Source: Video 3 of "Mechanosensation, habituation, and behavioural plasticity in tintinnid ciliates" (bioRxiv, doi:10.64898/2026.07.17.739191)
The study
The authors apply controlled mechanical stimuli to single tintinnids, marine planktonic ciliates living in a vase-like shell (lorica), and film them at high speed. Cells were wild-collected off Teignmouth, UK.

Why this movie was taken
It shows the basic touch assay in Schmidingerella sp., which has a transparent lorica and a ring of long compound cilia (the ciliary band) at its anterior end. No fluorescent marker is described. The cell is held at its posterior end by a suction pipette (left); a fine glass probe (tip about 1 µm, right) is driven forward and back by a motorised manipulator, 67 µm at about 400 µm/s, about 0.43 s per stimulus. Two recordings, apparently shown one after the other, each have three stimuli: first with 2 s between stimuli, then with 0 s. The printed clock (seconds) probably restarts for the second. Methods give 140–250 frames per second; playback speed is not stated. Scale bar 20 µm.

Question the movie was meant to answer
Does touch change the beating of the cilia or the cell's shape or position and, if so, when, where and for how long, and does the interval between stimuli matter?

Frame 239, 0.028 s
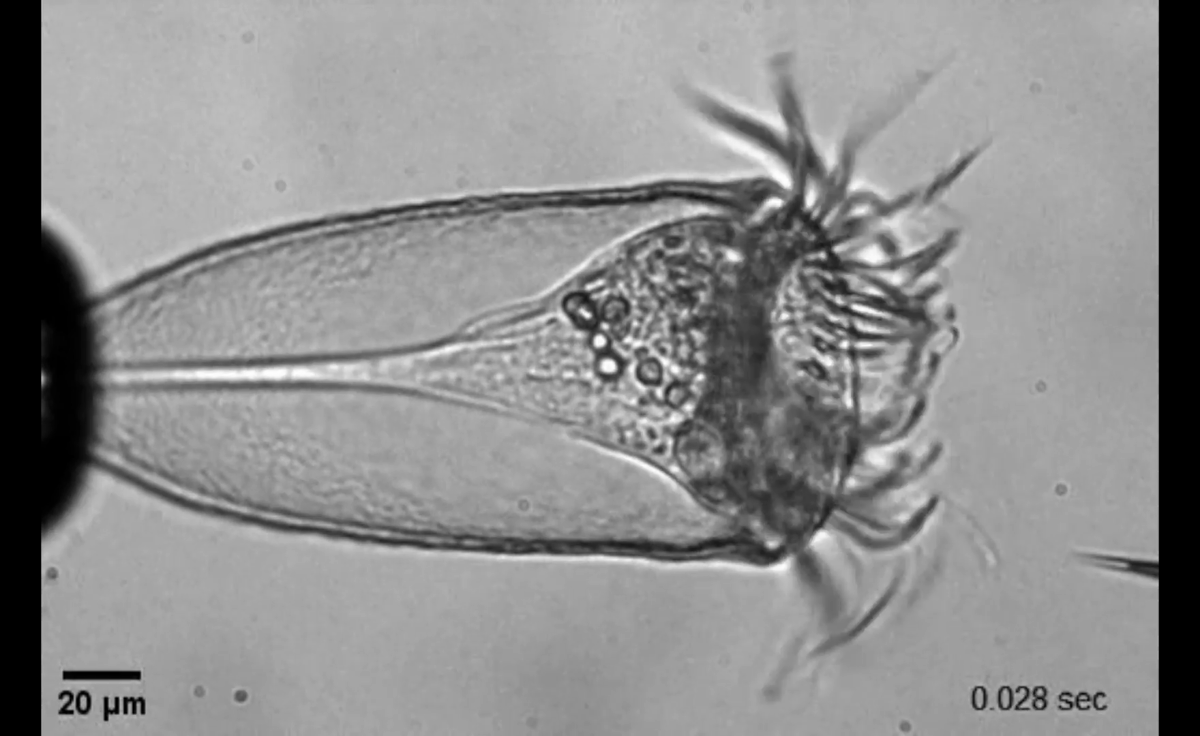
The system is a single tintinnid, a cell that lives inside a secreted, vase-shaped lorica and works through its open mouth. The cell anchors itself near the closed end by a thin, contractile stalk. The stalk widens into a granular body with rounded inclusions, probably food vacuoles and storage droplets, and the body carries a ring of membranelles, each a bundle of many cilia beating as one. In tintinnids generally, this band drives both swimming and the feeding current, and a disturbed cell can pull back into its lorica. In ciliates such as Paramecium, anterior touch depolarises the membrane, and calcium entry reorients the ciliary beat; calcium also triggers contraction in stalked ciliates. Whether this cell uses either response is what the probe will test.

The cell now appears extended and undisturbed. Its stalk is drawn out long and straight, its body fills the lorica mouth, and its membranelles splay out beyond the rim. Neighbouring membranelles hold different postures and some are motion-blurred, which suggests ongoing beating, though one frame cannot give its direction or frequency. The probe tip is still clear of the membranelles, roughly 20–30 µm ahead and to one side, so this is the pre-touch baseline. A 67 µm advance should bring it among the membranelles or to the oral rim on that side.

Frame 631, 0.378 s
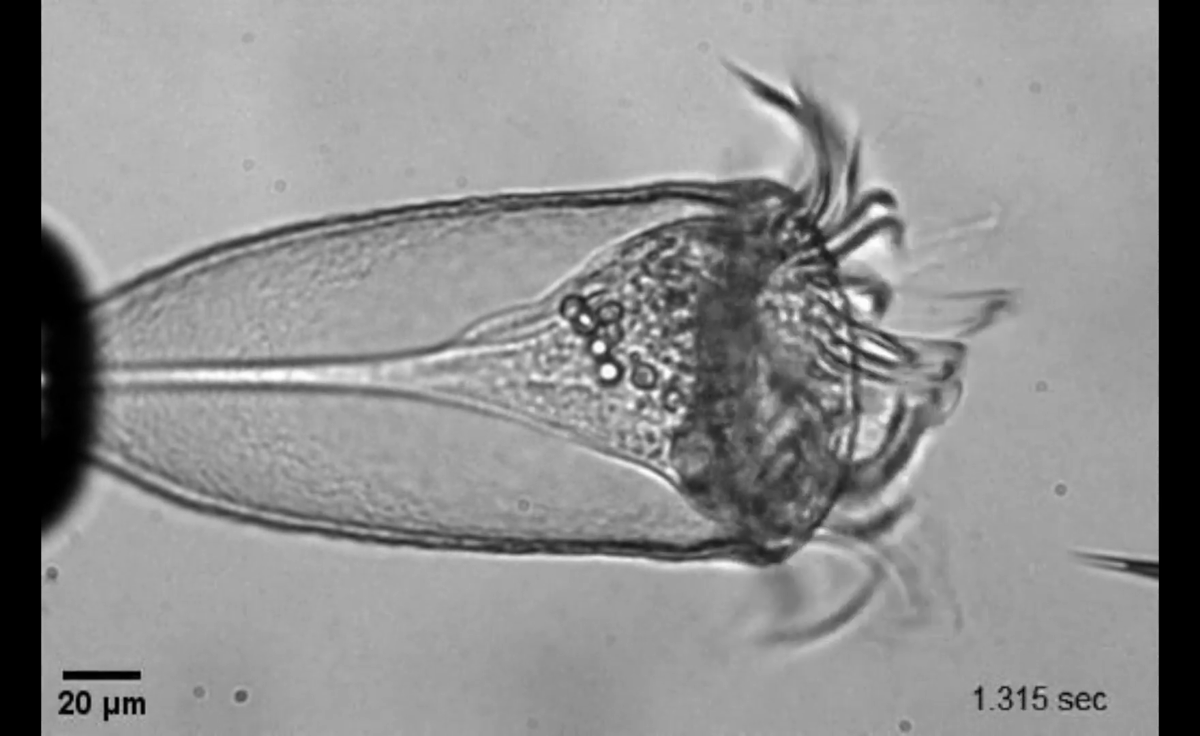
The cell answers its first touch by switching the whole ciliary band into a faster, differently shaped beat, the response the opening title card names ciliary reversal. Before it, the membranelles beat steadily at about 33 Hz, so matching postures then are recurring phases, not a pause. The probe starts forward at about 0.53 s. By 0.57–0.58 s, as its tip reaches the outermost sweep of the membranelles and is still some 30–40 µm from the oral rim, both flanks change within about 20 ms. The hooked series gives way to straight, then looping postures, and the beat quickens to about 55 and then 47 Hz. So fast a spread suggests a cell-wide signal, probably depolarisation with calcium entry, as triggers reversal in Paramecium (PMC9946239). Pushed fluid could contribute to the trigger.

The body inclusions and collar move back 3–4 µm, the collar splits around a pale gap, and the stalk bows sideways by a few micrometres. A slackened stalk fits reversed thrust pushing the cell backward better than stalk contraction, though this is inference. The probe is fully back by about 0.91 s, but the beat stays switched until 1.08–1.14 s, roughly 0.5 s in all. The inclusions then return and the beat slows to near 33 Hz by about 1.3 s.

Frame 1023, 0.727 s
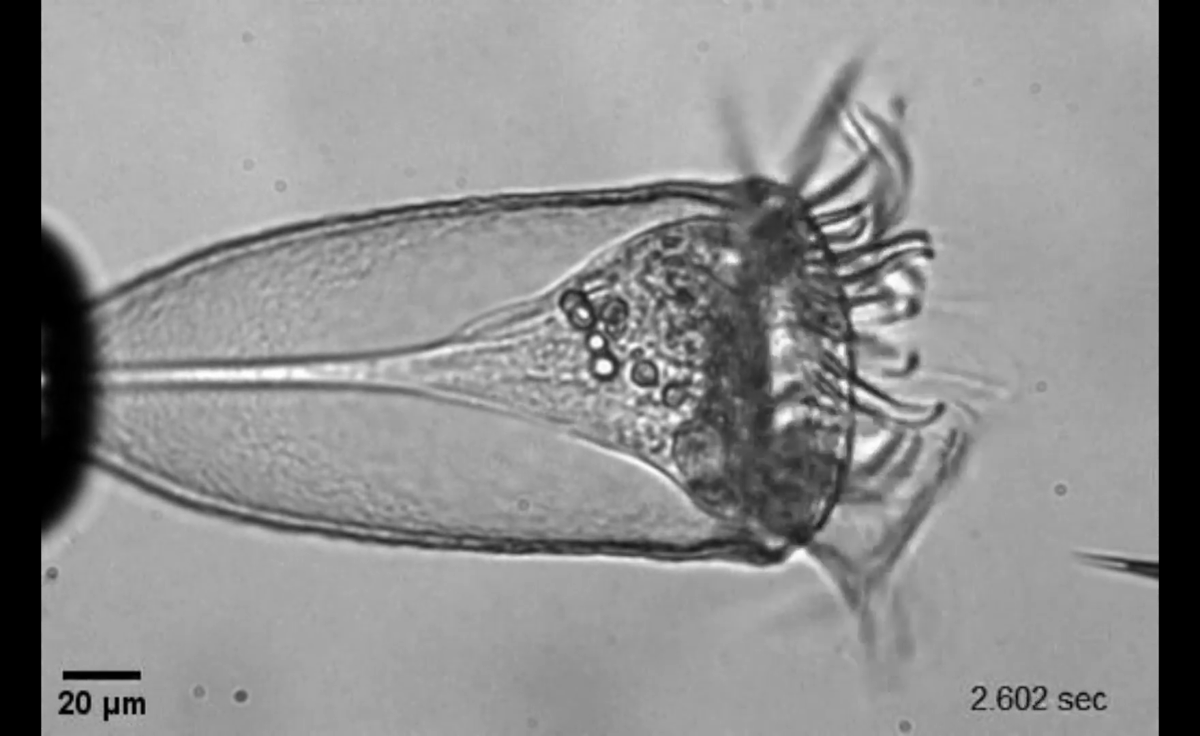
The cell is back in steady, coordinated beating, and this between-touch period shows what its undisturbed rhythm looks like. With the probe withdrawn, the membranelles beat at about 33 Hz and cycle through the same arrangements. Those at 1.53 and 2.60 s nearly match, as do those at 1.75 and 1.97 s. Neighbours form a graded series of bends and their beat phase steps around the rim, as expected of a metachronal wave, in which each membranelle beats slightly out of phase with the next. In tintinnids this drives the feeding and swimming current.

The switched beat has ended by the start of this period, but its after-effects fade more slowly. The exact set of postures keeps shifting until about 1.7–1.9 s, while the collar creeps back to its former place. If calcium caused the reversal, most has presumably been cleared from the cilia by 1.3 s, with perhaps a small residue lasting a few tenths of a second longer.

The body and extended stalk otherwise hold their position, so the cell shows no delayed withdrawal.

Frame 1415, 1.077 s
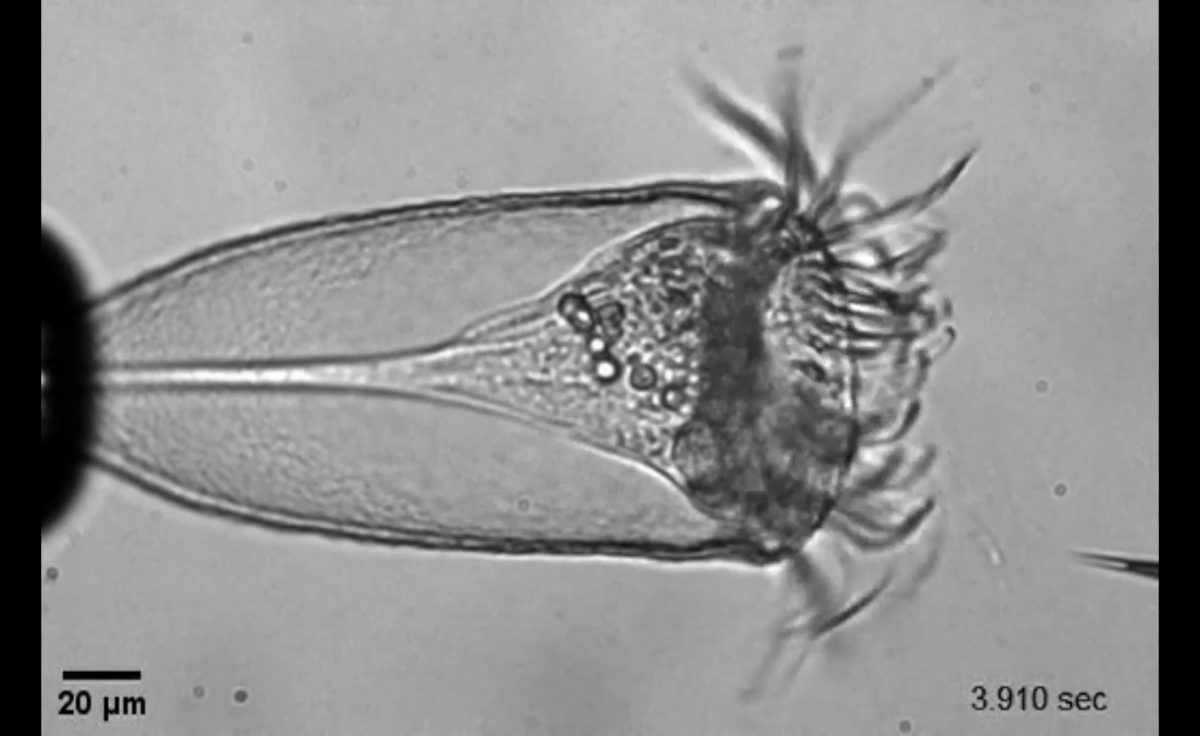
The cell answers the second touch with another ring-wide reversal, faster in beat and briefer than the first, and without retreating into the lorica. The probe starts at about 2.97 s. All parts of the band change together between 3.00 and 3.02 s, when the tip reaches the outer sweep of the membranelles but is still well short of the rim. The graded hooks become straight and then looping, even on the far flank, and the beat jumps from 33 to about 47 Hz. That repetition and near-simultaneity favour a signal across the cell, probably depolarisation with calcium entry, although pushed fluid could still be the trigger.

The whole front of the cell shifts with it: the inclusions move back about 4 µm, the collar splits around a pale gap, and the stalk bows. All reverse at about 3.38–3.42 s, soon after the probe is fully withdrawn at 3.33 s. They follow the beat, as a change in thrust would, though a slight contraction is not excluded.

This reversal lasts about 0.4 s against 0.5 s the first time, while the backward shift is no smaller. Ordered hooks are back by about 3.5–3.6 s and the postures settle further after that. One shorter response is too little to call habituation.

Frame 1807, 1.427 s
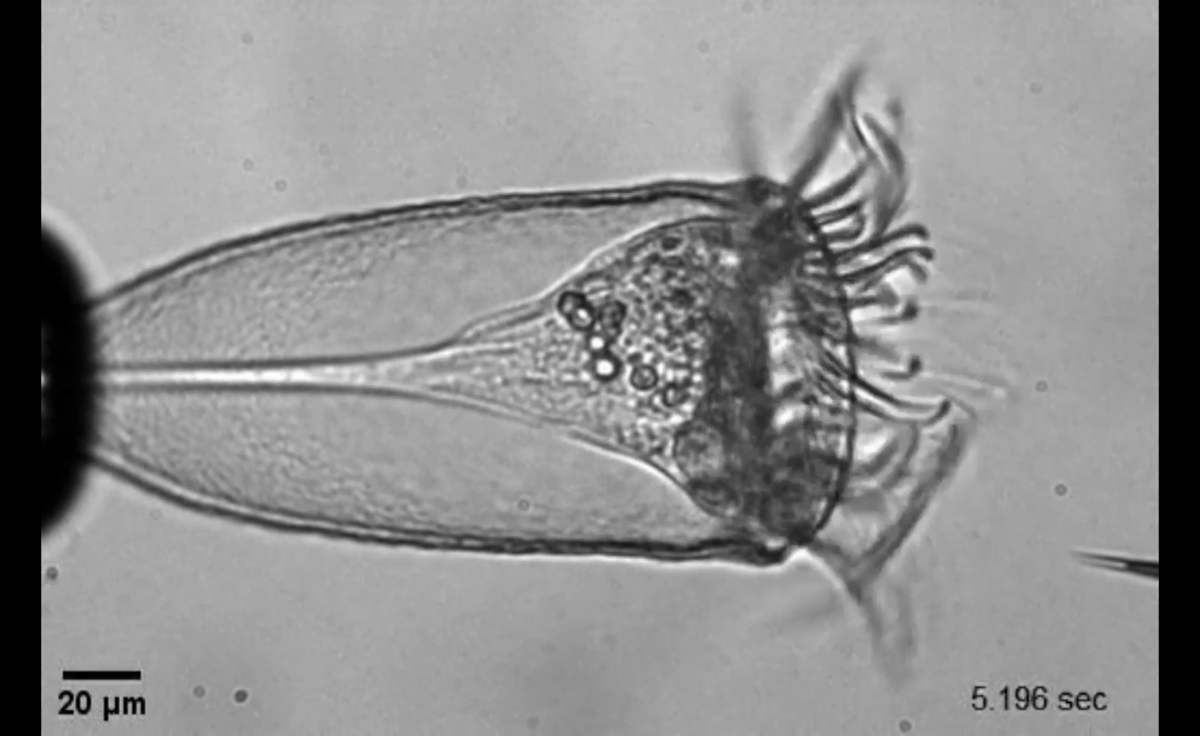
The cell has settled back into its undisturbed rhythm, a coordinated metachronal beat at about 32 Hz, and nothing suggests a delayed second response. The exact postures finish returning to their pre-touch set by about 4.2 s. The arrangements at 3.91 and 4.34 s nearly match, with outward-splayed membranelles on the side of the ring away from the probe, as do the hooked, graded series at 4.11 and 4.76 s. From 4.54 to 5.20 s the sampled series shifts only slightly around the rim. Because each membranelle beats about 20 times between those moments, that creep does not give the wave's true speed or direction.

Pale patches at the front edge of the collar come and go with these phases, without any touch. They are separate from the gap that opened within the collar at the second touch, which does not appear now, so the gap still goes with the reversed beat.

The stalk stays extended and the body inclusions hold position. Any calcium signal has presumably ended, leaving the cell near baseline for the third touch.

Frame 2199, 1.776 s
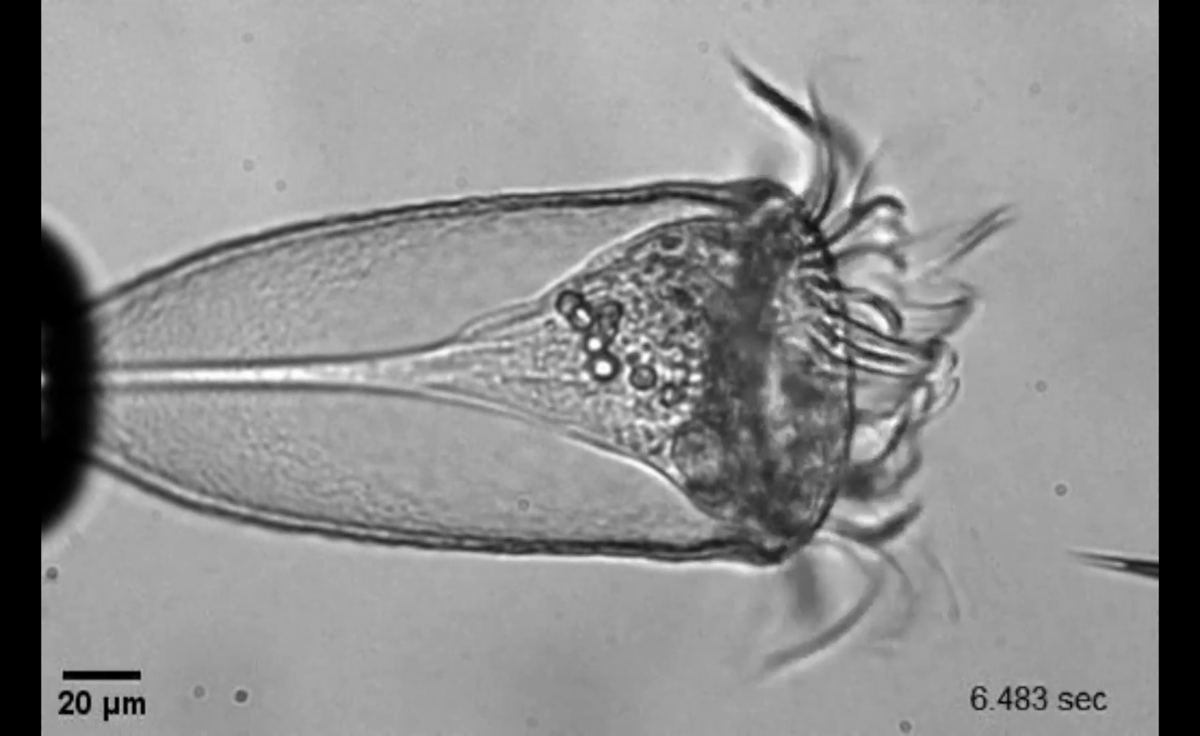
The cell reverses again at the third touch, so two seconds of rest keep it responsive, but the reversal is shorter each time. At 5.42 s the probe has started forward and the membranelles keep their graded hooks. Between 5.43 and 5.47 s, as the tip reaches their outer sweep, the ring changes on both flanks within about one beat, first straightening and then looping. The beat rises from about 32 Hz to about 55 and then 47 Hz. Touch and nearby fluid push are not separated by this timing.

The collar splits around its gap, the inclusions move back about 4 µm and the stalk bows, as before. This is probably the body yielding to reversed thrust, or else a slight contraction. All three end together at 5.77–5.79 s, almost as the probe becomes fully withdrawn, and the beat is near 33 Hz again by about 6.0 s. The postures settle over a few tenths of a second more.

The three reversals have lasted about 0.5, 0.4 and 0.3 s, with no fall in the backward shift. Slight adaptation of the mechanosensory or calcium channels could shorten them, but three touches to one cell cannot establish habituation.

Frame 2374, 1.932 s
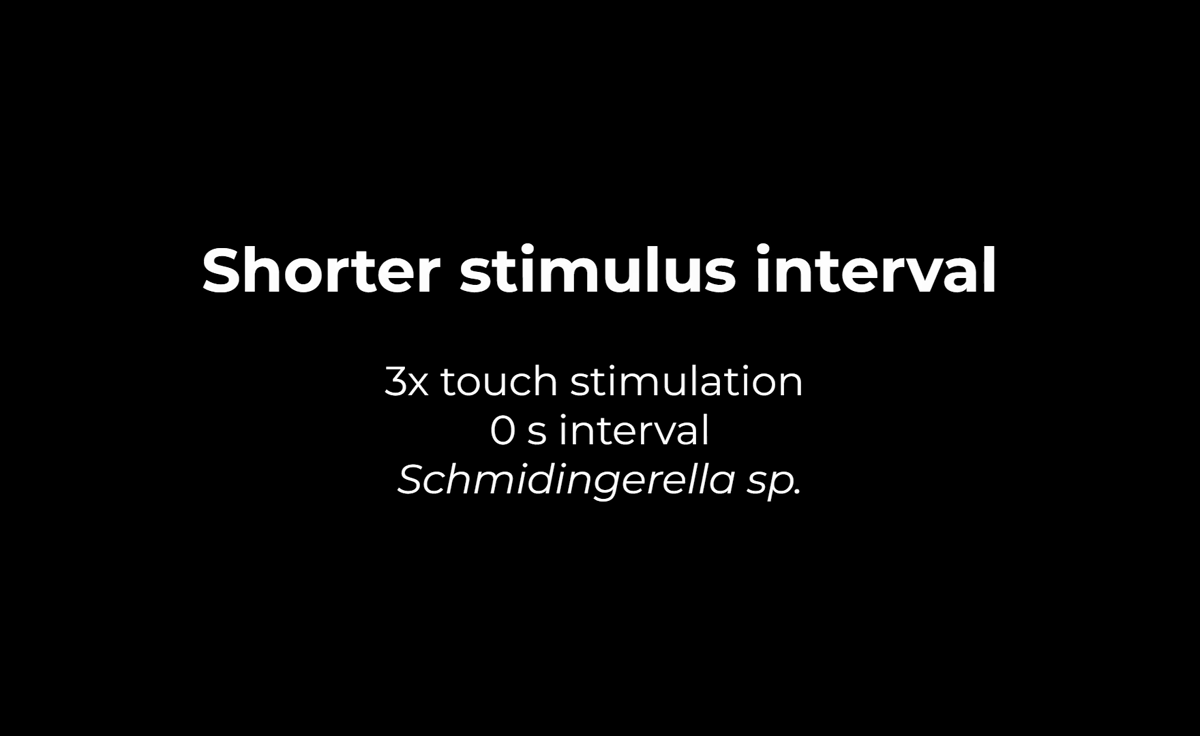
The cell ends the first recording in its undisturbed rhythm, with no delayed reaction more than a second after the third touch. Its membranelles beat at about 32 Hz in a graded series of bends, and the arrangement at 6.48 s, including the outward-splayed membranelles on the side away from the probe, largely recurs at 6.98 s. This fits a coordinated metachronal wave. The stalk stays fully extended and the body inclusions hold still, so three touches spaced by 2 s have triggered brief reversals but no withdrawal into the lorica.

At 6.58–6.68 s, pale patches brighten at the front of the collar without contact and shift around the rim with beat phase. The gap within the collar does not reopen and the body does not move back, so those two changes remain the better signs of a reversal.

The recording with no rest between touches comes next. Each reversal outlasted first contact by about 0.3–0.5 s, so immediate repeats may catch the cell before it recovers. Its responses could then merge into one longer reversal, or weaken if the mechanosensory or calcium channels remain inactivated.

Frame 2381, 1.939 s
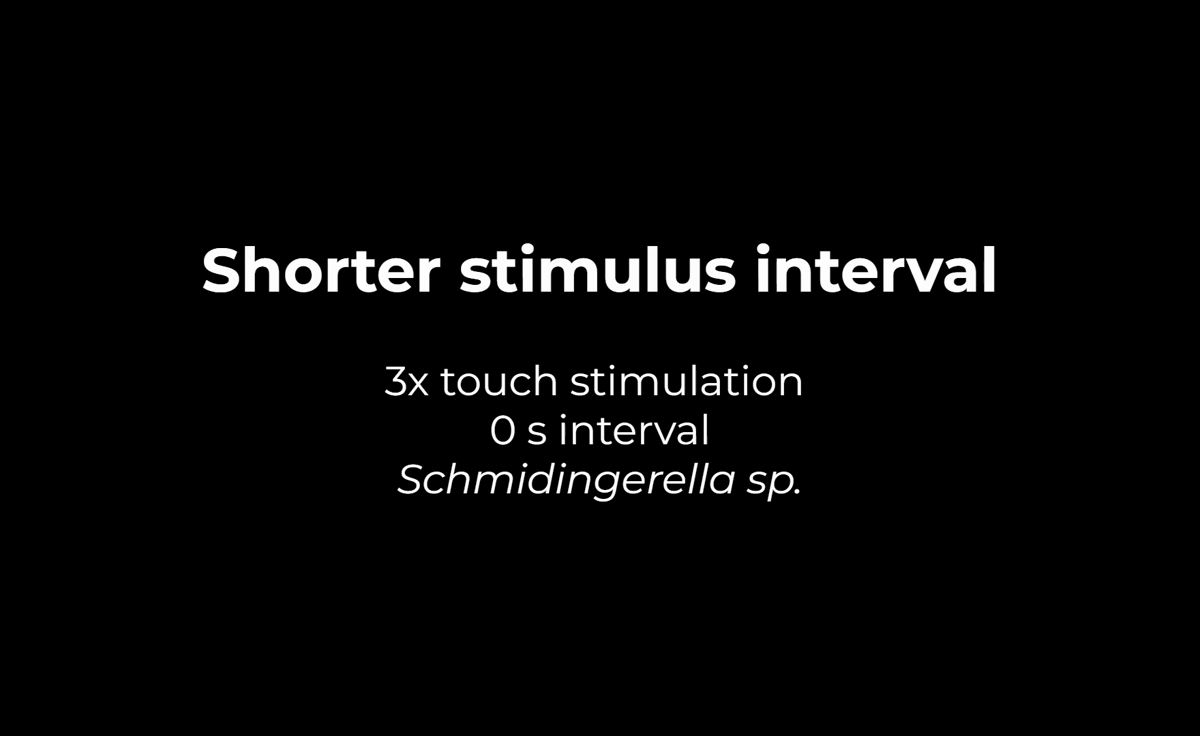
No cell is in view between the recordings, so this interval adds no evidence about the ciliary band, the oral region or the stalk. The title card confirms only that a *Schmidingerella* will now receive three touches with no programmed rest, and it does not say whether this is the same individual.

At about 0.43 s per stimulus, contacts should recur roughly every 0.43 s, close to the 0.3–0.5 s that each reversal lasted in the first recording. The cell will therefore have little or no time at baseline between touches, and the whole series should last about 1.3 s. If the slower beat and graded hooks reappear between contacts, recovery is fast enough to keep pace. If the fast, reversed beat persists until after the last withdrawal, the responses are merging. A retreat into the lorica would suggest that closely spaced touches add up to a contraction threshold that spaced ones did not reach.

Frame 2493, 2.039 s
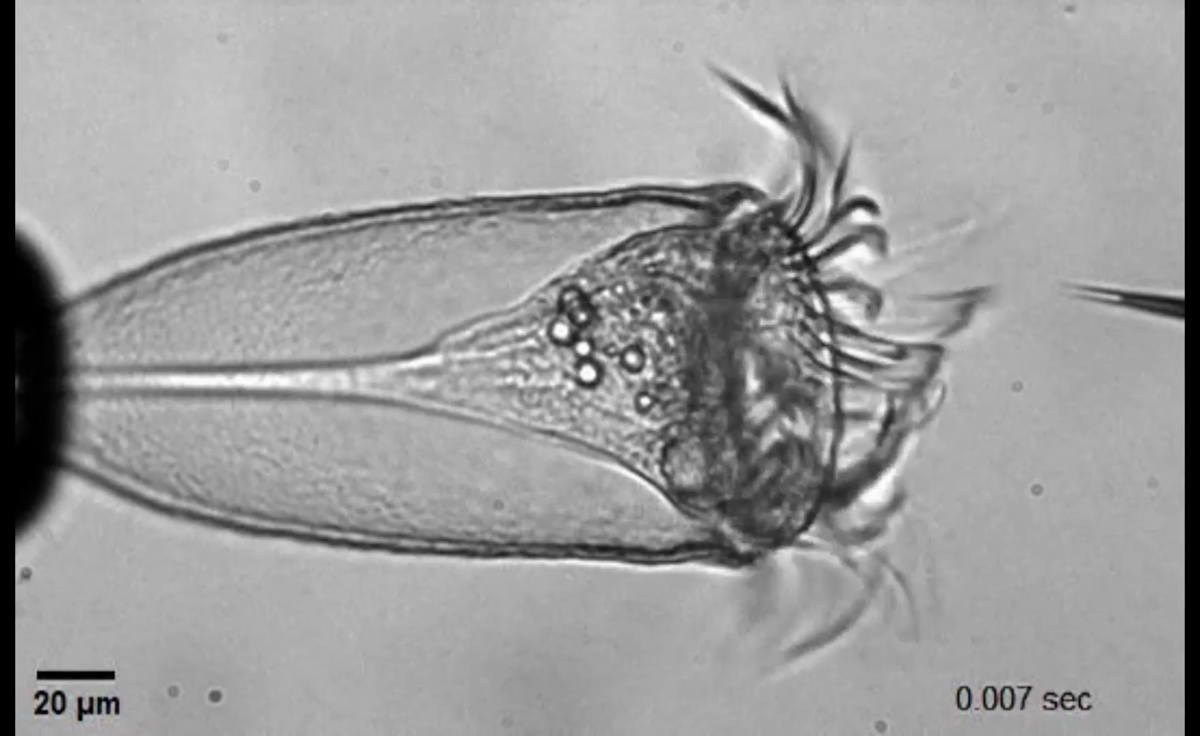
The second recording opens with an extended, active cell, giving a fresh pre-touch baseline, and the clock has restarted at 0.007 s. The stalk is drawn out straight and the body fills the lorica mouth, so the cell is not retracted. Around the ring, some membranelles splay outward, their neighbours hook and others reach forward. That graded series fits a metachronal wave, although one frame cannot show its direction or frequency.

Pale patches already lie in front of the dark collar before any contact, which again argues that they are not a sign of touch. The collar's posterior edge and the round inclusions are better landmarks for judging contraction.

The probe tip is about 15–20 µm ahead of the nearest membranelles and about 60 µm from the oral rim. A 67 µm advance should therefore pass through the cilia and probably reach the rim, so bending of the cilia, fluid push and contact with the cell surface could each trigger a response.

